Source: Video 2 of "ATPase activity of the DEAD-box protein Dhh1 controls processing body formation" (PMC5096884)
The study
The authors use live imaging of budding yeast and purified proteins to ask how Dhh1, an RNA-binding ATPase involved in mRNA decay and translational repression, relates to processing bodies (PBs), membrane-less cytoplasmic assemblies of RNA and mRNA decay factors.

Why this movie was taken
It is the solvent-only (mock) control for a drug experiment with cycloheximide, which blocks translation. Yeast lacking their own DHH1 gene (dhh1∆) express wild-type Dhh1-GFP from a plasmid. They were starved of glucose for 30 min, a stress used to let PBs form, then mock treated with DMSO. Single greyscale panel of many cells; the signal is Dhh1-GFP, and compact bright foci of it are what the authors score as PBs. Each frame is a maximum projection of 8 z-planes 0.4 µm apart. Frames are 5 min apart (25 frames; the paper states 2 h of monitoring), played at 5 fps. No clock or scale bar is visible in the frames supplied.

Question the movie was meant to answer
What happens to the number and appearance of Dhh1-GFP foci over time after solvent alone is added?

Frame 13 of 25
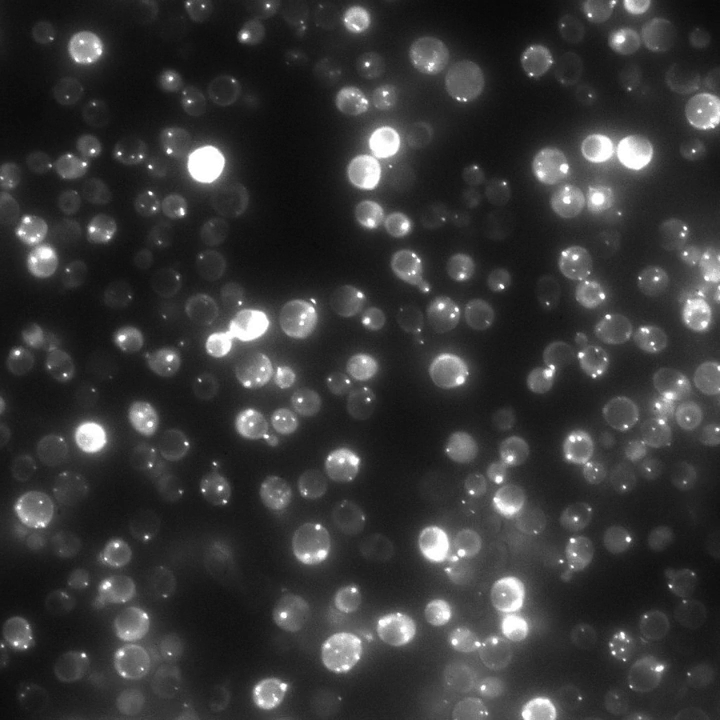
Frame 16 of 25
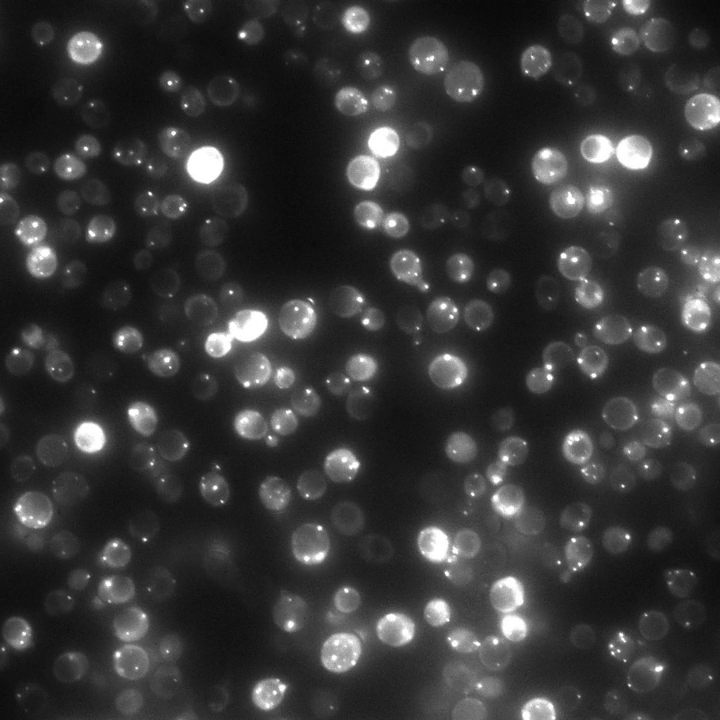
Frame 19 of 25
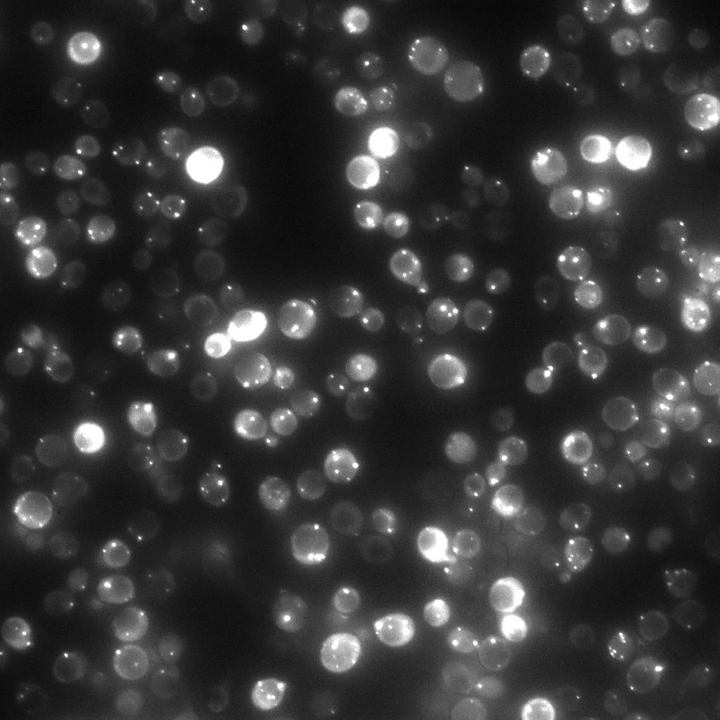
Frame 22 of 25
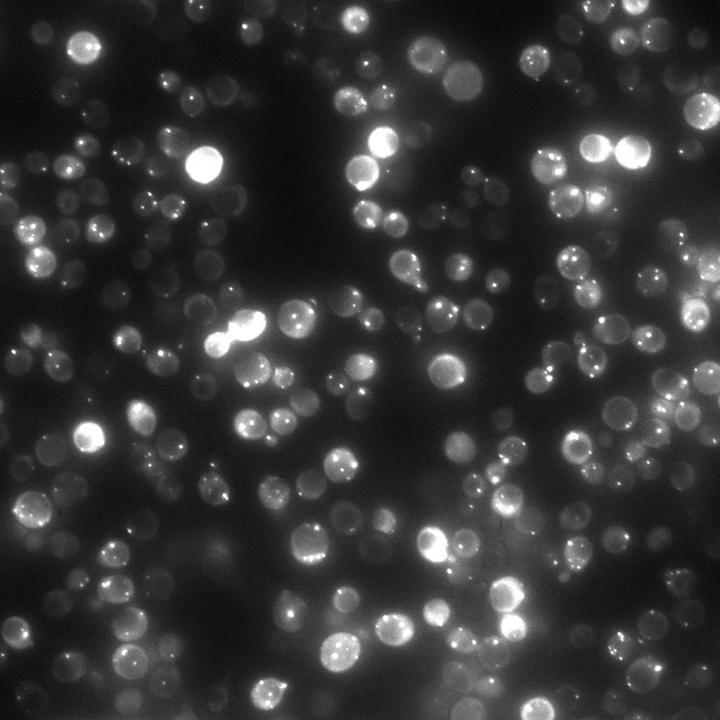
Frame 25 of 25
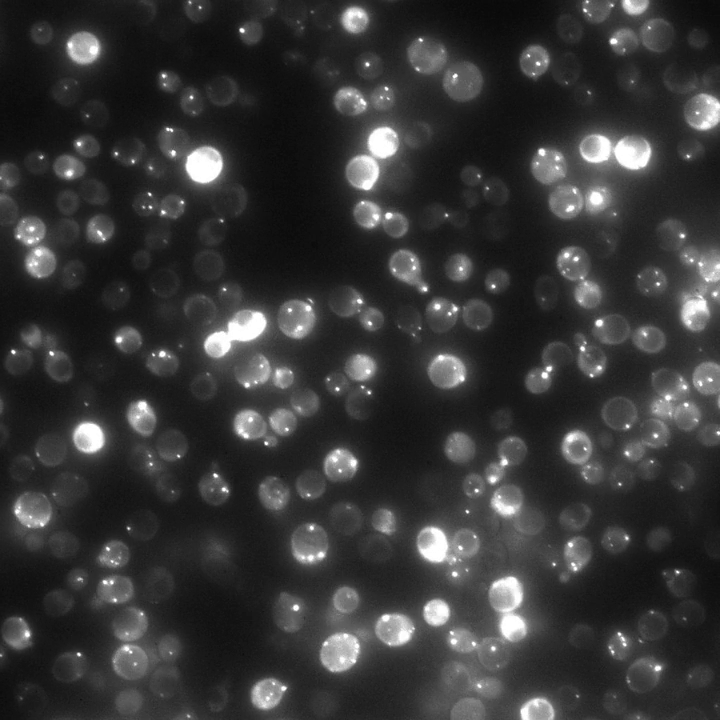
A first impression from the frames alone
PBs line up as a resolved row along one edge and do not round up into one body. Seen: the large cell's foci gather at one pole from about frame 8, form a row of about three by frames 16-18, and read as about four closely spaced foci in frames 21-25, while one focus stays near the opposite pole. The small cell also keeps a tight row late in the movie (frames 16-25 in the earlier notes). Inference: liquid-like bodies in contact for tens of minutes would be expected to fuse, so these PBs may be held apart by a scaffold (vacuole-plasma membrane cleft, ER or nuclear envelope), be stiff or RNA-coated, or be spread in depth. A narrow crescent beside a vacuole would by itself favour a line.

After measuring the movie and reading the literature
Yeast RNA bodies line up, but some merge
In one starved yeast cell bright RNA-protein bodies stay in a short chain for nearly an hour, while in the main cell reported the "row" reshuffles between frames in a thin strip of cytoplasm and some bodies appear to merge.

What could not be tested comes first. Deciding whether bodies in a row are held apart needs 3D gaps, vacuole and ER markers, and half-bleach FRAP, none of which these data contain. A detector-matched null and an injected-row control were not run before the calls ran out.

The pixels give a split answer: a lasting chain in one of the two named cells. In the large cell, bodies do lie along the bottom pole, but by eye the count goes from two (frames 9-14, 16-17) to about three, to four at frame 22, and back to three at frame 25, with shifts of several pixels. They sit where the diffuse signal is brightest, under a large dim area that is probably the vacuole (inferred). Projection of such a crescent gives a line without a scaffold.

"Do not round up" also fails there. At the opposite pole, two foci touch at frame 11 and then read as one body, mostly round but lobed at frame 15 and elongated at frame 24. Summed signal is 5010 before and 4018-5074 in frames 12-15, but the same window varies from 3466 to 7170 over the movie and pixels clip, so this supports fusion only weakly. Two pairs in the row also become single (frames 15-16, 23-25), yet one body becomes two (frames 14-15), so overlap in depth remains possible. Frequent fusion and rounding is the published behaviour of yeast P bodies (PMC4522596).

The small cell is the better case. Its chain keeps an axis of 47-66 degrees for 12 frames, 55 minutes, with three peaks resolved in 7 of 12 frames, some by only about 10 grey levels. Isolated spots across the movie are stretched along 40 degrees, so the straightness is partly optical; cell outlines are not stretched.

Across 216 cells, 15 of 75 close triplets are straight, 20% against 17±2% for resampled positions; 26 of the 75 come from the small cell. The detector followed the visible chain for only two consecutive frames, so finding no other long chain is weak. Video 4 gave 2 of 5 against 17±5%, too few to judge. A discarded earlier test ran slightly above its null in all three movies.

The paper plots foci number, not arrangement; its Figure 3B DMSO panel appears to be a crop of this movie. Dhh1 exchanges within a minute while Dcp1, Dcp2 and Edc3 recover little, so a slow core is possible. Arrested coalescence is known from simulation (PMC11788481).

Verdict: the large-cell row is probably crowding in a crescent, with apparent merging. The small-cell chain is seen in one cell; its cause is untested.

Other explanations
1. Separated in depth (counted inside the 70% for the small cell). For: projection of 8 planes at 0.4 µm discards z, and a body in the large cell re-splits (f14 to f15). Nothing in the movie can exclude it; it could also explain the apparent mergers as overlap.
2. Scaffold or tether (ER, nuclear envelope, organelle cleft). For: steady axis in f14-25. Against: 1 cell, no marker, axis near the direction of optical stretch. About 12%.
3. Stiff or coat-arrested bodies that touch without fusing. For: chain steps near the spot size along that axis; the large cell's top pair stayed apart in f1-7, though about 7 px apart; arrested coalescence is known in simulation (PMC11788481); Dcp1, Dcp2 and Edc3 recover only about 15-25% in FRAP (Figure 3A). Against: apparent mergers in the same movie, and about 65% Dhh1-GFP recovery in 50 s, which shows exchange of Dhh1 but does not measure fusion. About 13%.
4. Purely optical chain from one smeared body. For: 40-degree stretch. Against: neighbouring foci in the same cell and frame are single spots. About 5%.

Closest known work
Nearest, opened in passages: PMC4522596 (Kroschwald 2015). Yeast P bodies are smooth and spherical, fuse frequently and relax rapidly into a sphere. Same: the merging seen in the large cell. Differs: passages read do not describe chains that stay unfused. What is left as new: one chain in one cell, cause unknown.
Opened in passages: PMC11788481 (Chattaraj and Shakhnovich 2024). Simulations of condensates that stay as many droplets; says experiments mostly show droplets that rarely coalesce. Same: non-coalescence in general. Differs: no yeast, no rows.
Seen in search only: PMC4053424 (P-body transport in the yeast cell cycle) and PMC6366900 (Pat1 and Dhh1 in PB assembly); the openings shown do not mention rows.

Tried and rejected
Shear through z turning a vertical stack into a row: made unlikely, because cell outlines show no matching stretch.
Drift: about 4 px over the movie, registered out before the population tests.
First population test: discarded because the cells topping its list are mainly bright ones where clipped plateaus give false peaks; its straight fractions were above null in all three movies, reported above. Close pairs were fewer than null in main (3678 vs 4031) and more in Videos 3 and 4 (3460 vs 3366; 1910 vs 1753).
Second test: needs a brightness dip between peaks. Its pair and triplet counts fall far below the null (main 562 pairs vs 1393) because the detector drops touching pairs and the null does not, so only the straight fraction is used. It found 4 straight triplets of 26 in the visible small-cell chain (longest run 2 frames) and 0 of 1 in the large cell; the absence of other long rows is therefore weak.
Not done: injected-row control and a detector-matched null; no calls remain.
Checks were crops at wrong coordinates; a check gave no output and was rerun as a check.

